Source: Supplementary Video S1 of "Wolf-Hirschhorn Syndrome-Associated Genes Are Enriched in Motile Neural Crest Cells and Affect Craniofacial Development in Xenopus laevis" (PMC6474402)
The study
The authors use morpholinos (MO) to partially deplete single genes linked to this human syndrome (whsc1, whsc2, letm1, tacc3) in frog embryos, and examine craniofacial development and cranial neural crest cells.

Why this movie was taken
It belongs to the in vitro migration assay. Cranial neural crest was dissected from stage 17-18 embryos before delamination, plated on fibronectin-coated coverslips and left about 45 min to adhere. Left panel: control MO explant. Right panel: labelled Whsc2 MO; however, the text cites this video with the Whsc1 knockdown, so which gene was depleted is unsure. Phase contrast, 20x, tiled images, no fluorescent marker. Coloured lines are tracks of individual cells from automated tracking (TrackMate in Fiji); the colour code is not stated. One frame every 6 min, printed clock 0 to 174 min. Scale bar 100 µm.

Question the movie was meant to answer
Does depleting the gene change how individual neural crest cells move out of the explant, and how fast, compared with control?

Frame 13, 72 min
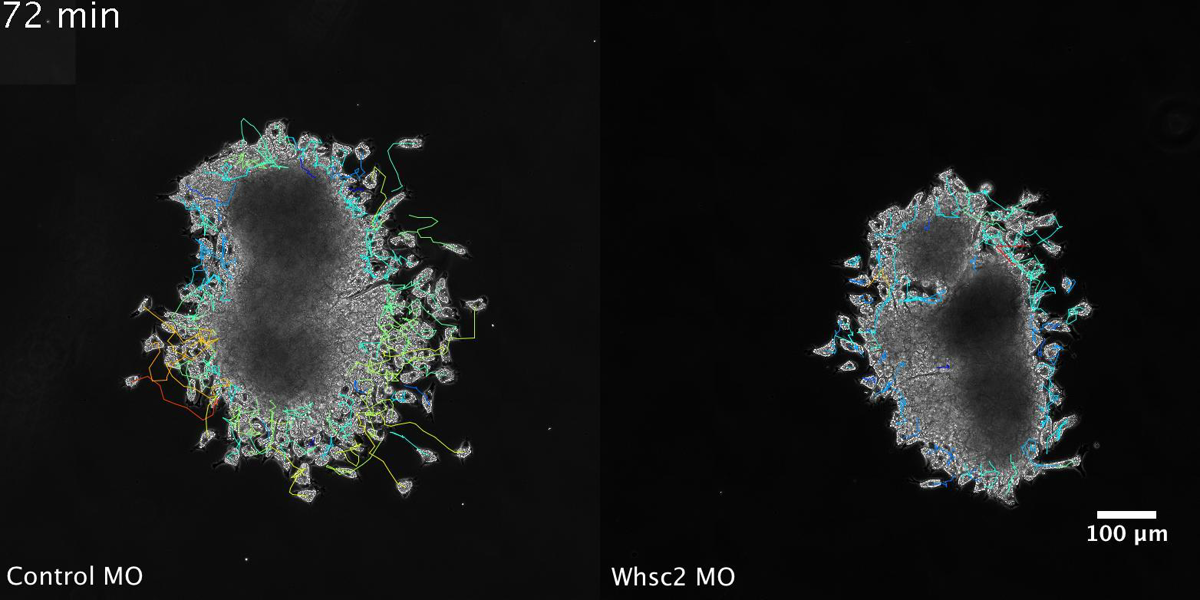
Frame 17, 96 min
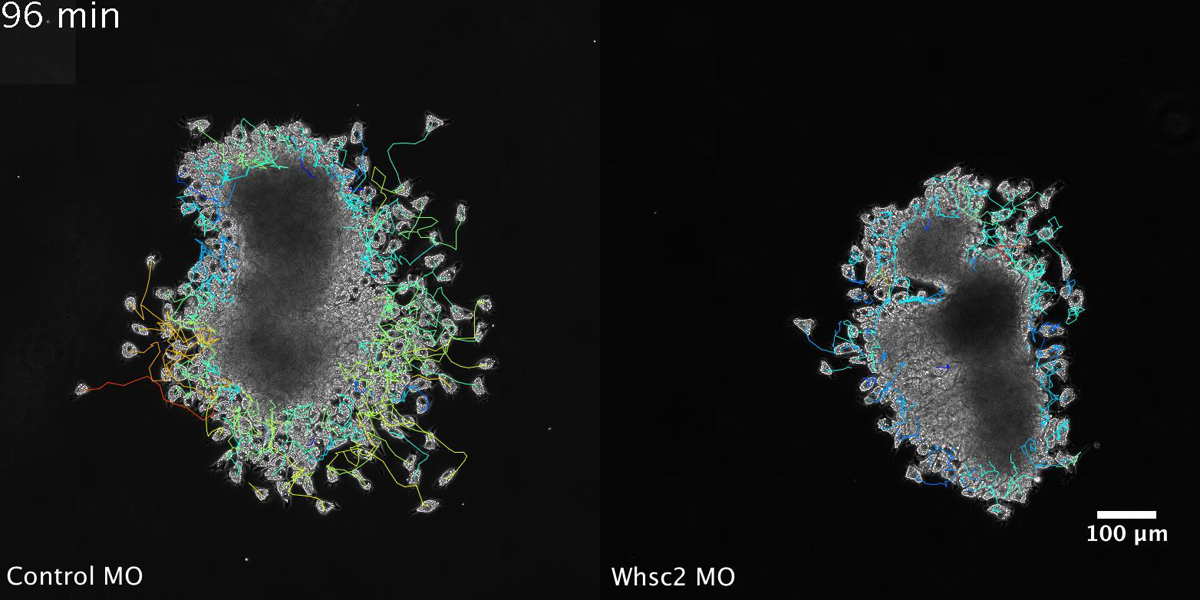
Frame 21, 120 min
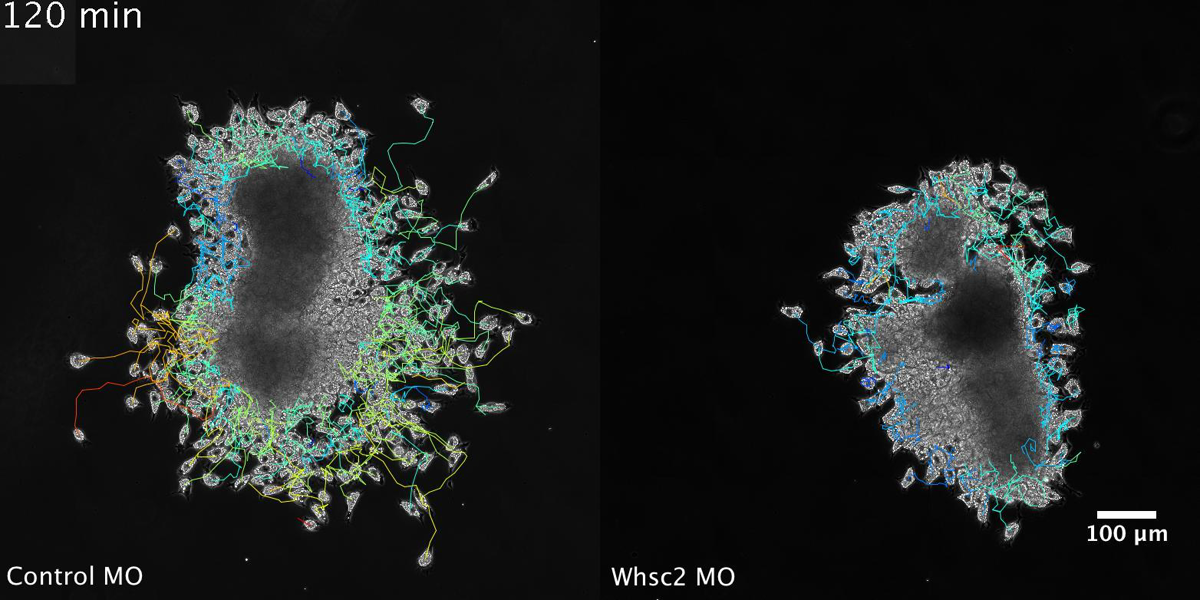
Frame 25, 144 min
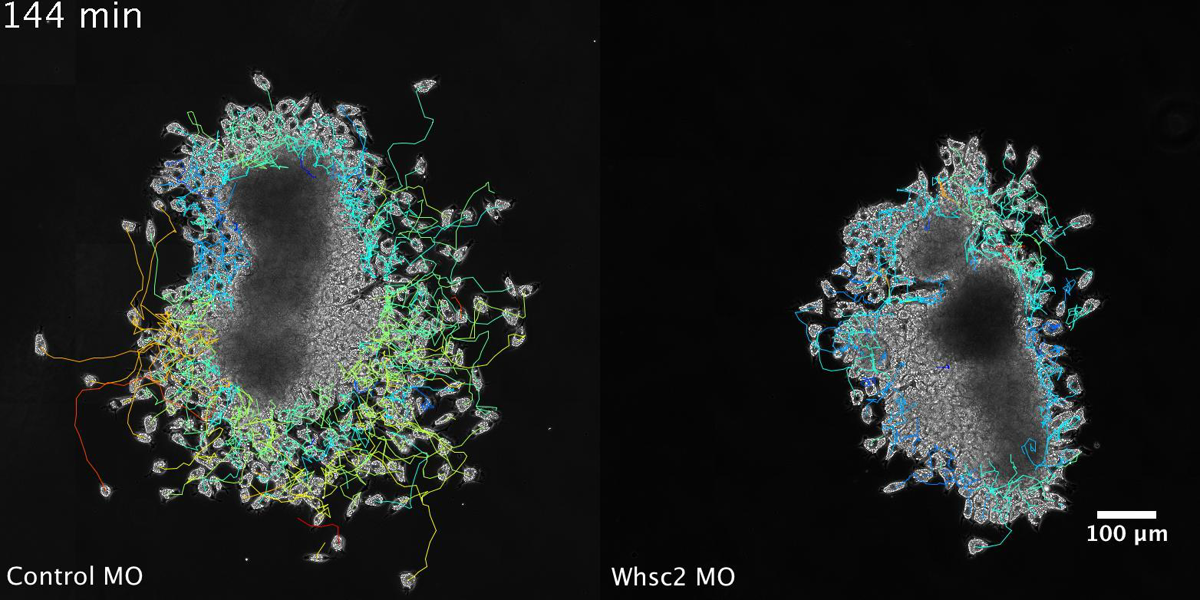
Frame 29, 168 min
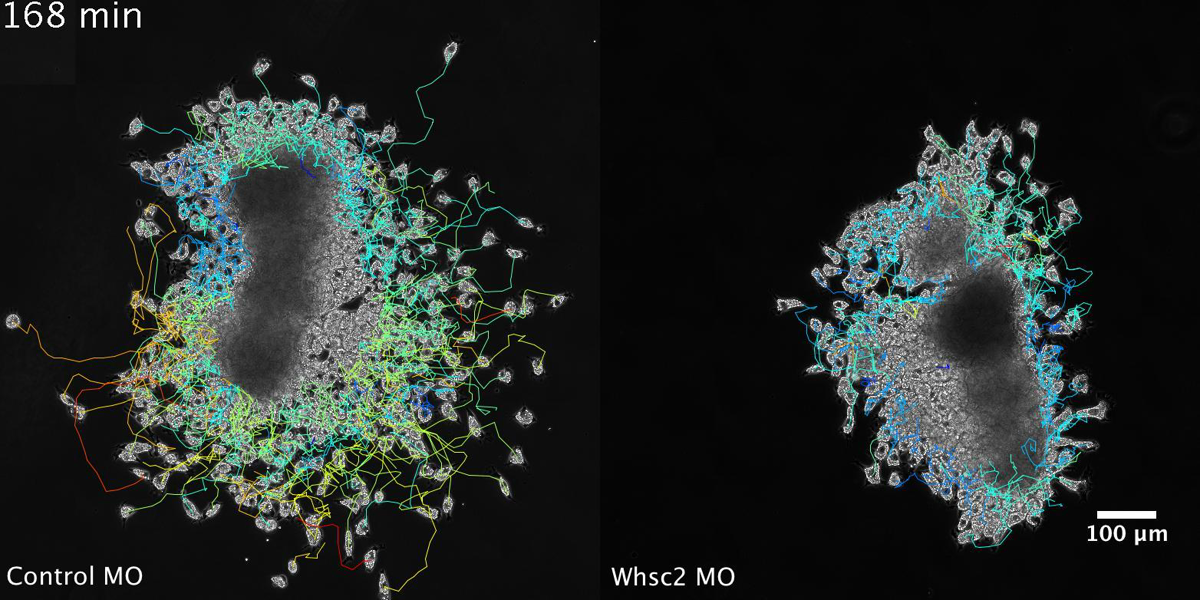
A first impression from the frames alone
The depleted core stays compact and becomes a darker, rounder mass, as if the tissue resists wetting the substrate. Seen: the morphant's middle core remains thick and looks darker and rounder late in the movie (clearest from about frame 20), while the cells left of it spread into a thin sheet. The control core narrows steadily beside a widening sheet. Known: whether an aggregate spreads depends on the balance between cell-cell cohesion and cell-substrate adhesion. Inference: depletion may leave cohesion too high or traction too low, for example through an incomplete cadherin change. The defect would then lie partly in feeding cells out of the core as well as in the crawling of free cells. Darkness in phase contrast only suggests thickness.

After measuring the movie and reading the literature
One lump persists; the depleted core still thins
In one gene-depleted frog neural crest explant, one of three dark lumps keeps its size for three hours without getting darker while the other two thin out, so this single explant does not show that depleted tissue as a whole resists spreading.

The claim needs tissue height, cell cohesion and traction in several size-matched explants. None can be measured here: there is one depleted and one control explant, in phase contrast, and no other movie. What follows concerns shape and brightness only.

The finding is partly there. The depleted explant begins as three lobes beside a thin sheet. The middle lobe, one of three, keeps its outer area for three hours (19.5 to 19.0 thousand square microns). Neither of the two control lobes does. It does not become darker: it was the darkest region in the first frame and its grey level ends where it began. The reader probably saw contrast with the brightening surround. Inner contours become rounder, but the outermost does not, and the final outline is angular. Background and edge sharpness are steady, so focus or lamp drift is unlikely.

The claim also included the lower lobe, and there it fails. That lobe more than doubles in brightness, loses 37% of its area and stretches out; the upper lobe brightens too. A tissue-wide rise in cohesion should hold back all lobes, but two of three thin.

For the core as a whole, fractional loss is similar to control. The depleted core shrinks more in three of four fixed-threshold tests but only six of twelve rim-relative ones. Against my reading, it loses less area in absolute terms in all twelve, from a smaller start, and its total footprint grows less, about 1.7 against 2.0 fold. A mild retention defect therefore cannot be excluded.

The likeliest account is that one lobe was thicker, folded, pigmented or mixed with other tissue from the start. This is inference; no marker tests it. The authors excluded explants with neural or epithelial contaminant, so such pieces occur in this assay. The smaller footprint also fits the reported 7.5% lower mean speed after Whsc1 depletion.

By-product: Figure 6 shows this same explant, down to a dust speck, labelled Whsc1 KD. The movie's Whsc2 label is probably wrong; the corrigendum does not mention it. The Whsc2 explant in that figure, whose cells are reported faster, also ends with dark remnants, so a dark remnant need not mean slow migration.

The nearest opened work measures reduced dispersal of morphant crest explants and ties it to N-cadherin. What is left here is one persistent lobe in one explant, with no shown link to the gene.

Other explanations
1. Depletion raises cohesion or lowers traction so the core resists wetting. For: middle lobe persists with rounding inner contours; crevice beside it; lower footprint growth; smaller absolute core loss. Against: 2 of 3 lobes thin, and fractional core loss is not consistently lower (3 of 4 fixed and 6 of 12 relative settings show more loss in the morphant). The deciding tests (height, cadherin stain, dissociated cells, several size-matched explants) cannot be run here. About 8%.
2. Middle lobe holds non-crest tissue or pigment: a specific form of the best explanation, about 30% within its 70%. For: distinctly darkest from the start with a clear edge; the authors report excluding explants with neural or epithelial contaminant, so it occurs. Against: they showed this explant as representative; no marker, untested.
3. Slower crawling by free cells leaves tissue crowded around the core (authors' speed result). About 15% as the main cause. Against: does not explain why only 1 of 3 lobes persists. I did not re-track the cells.
4. Focus, illumination or display drift. Against: steady background and edge contrast; neighbouring lobes change differently. About 2%. The look of darkening is most likely contrast with the brightening surround (inference).
Remaining 5%: other causes.

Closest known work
Nearest opened: PMC5536867 (passages). PDGF-A/PDGFRα depletion reduces dispersion of Xenopus crest explants through lower N-cadherin, by Delaunay triangulation in 13-43 clusters per group. Same: reduced dispersal of morphant crest explants. Differs: other gene, cell spacing rather than core shape, many explants. What is left as new here is only the persistence of 1 of 3 lobes in one whsc1 explant, with no shown link to the gene.
PMC4920151 (passages): Dse morphant crest cells fail to adhere to fibronectin, round up and detach; a strong adhesion defect that looks unlike this movie.
PMC3871671 (passages): PTP4A3 inhibition slows crest cells in vitro; speed only.
PMC5691206 (passages): aggregate spreading as wetting; general physics, not crest.
PMC7924074 (opened): corrigendum to the source.
PMC3877381 (search abstract only): cadherin-11 and contact inhibition of locomotion.

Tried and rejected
Counting dark pixels without a texture limit took gaps between cells as core and gave a false growth of the control core; replaced by connected smooth regions and threshold sweeps. Positive check: the same measure finds the visible thinning of the morphant lower lobe and narrowing of the control core.
My first draft said the morphant core shrinks at least as fast as control. The rim-relative sweep does not uphold that (6 of 12 settings), so it is withdrawn in favour of 'similar, no consistent direction'.
Comparing absolute grey between panels was rejected (backgrounds 13 vs 5.5). Searches found no paper on whsc1 and crest cohesion; limited to titles and abstracts of open papers.

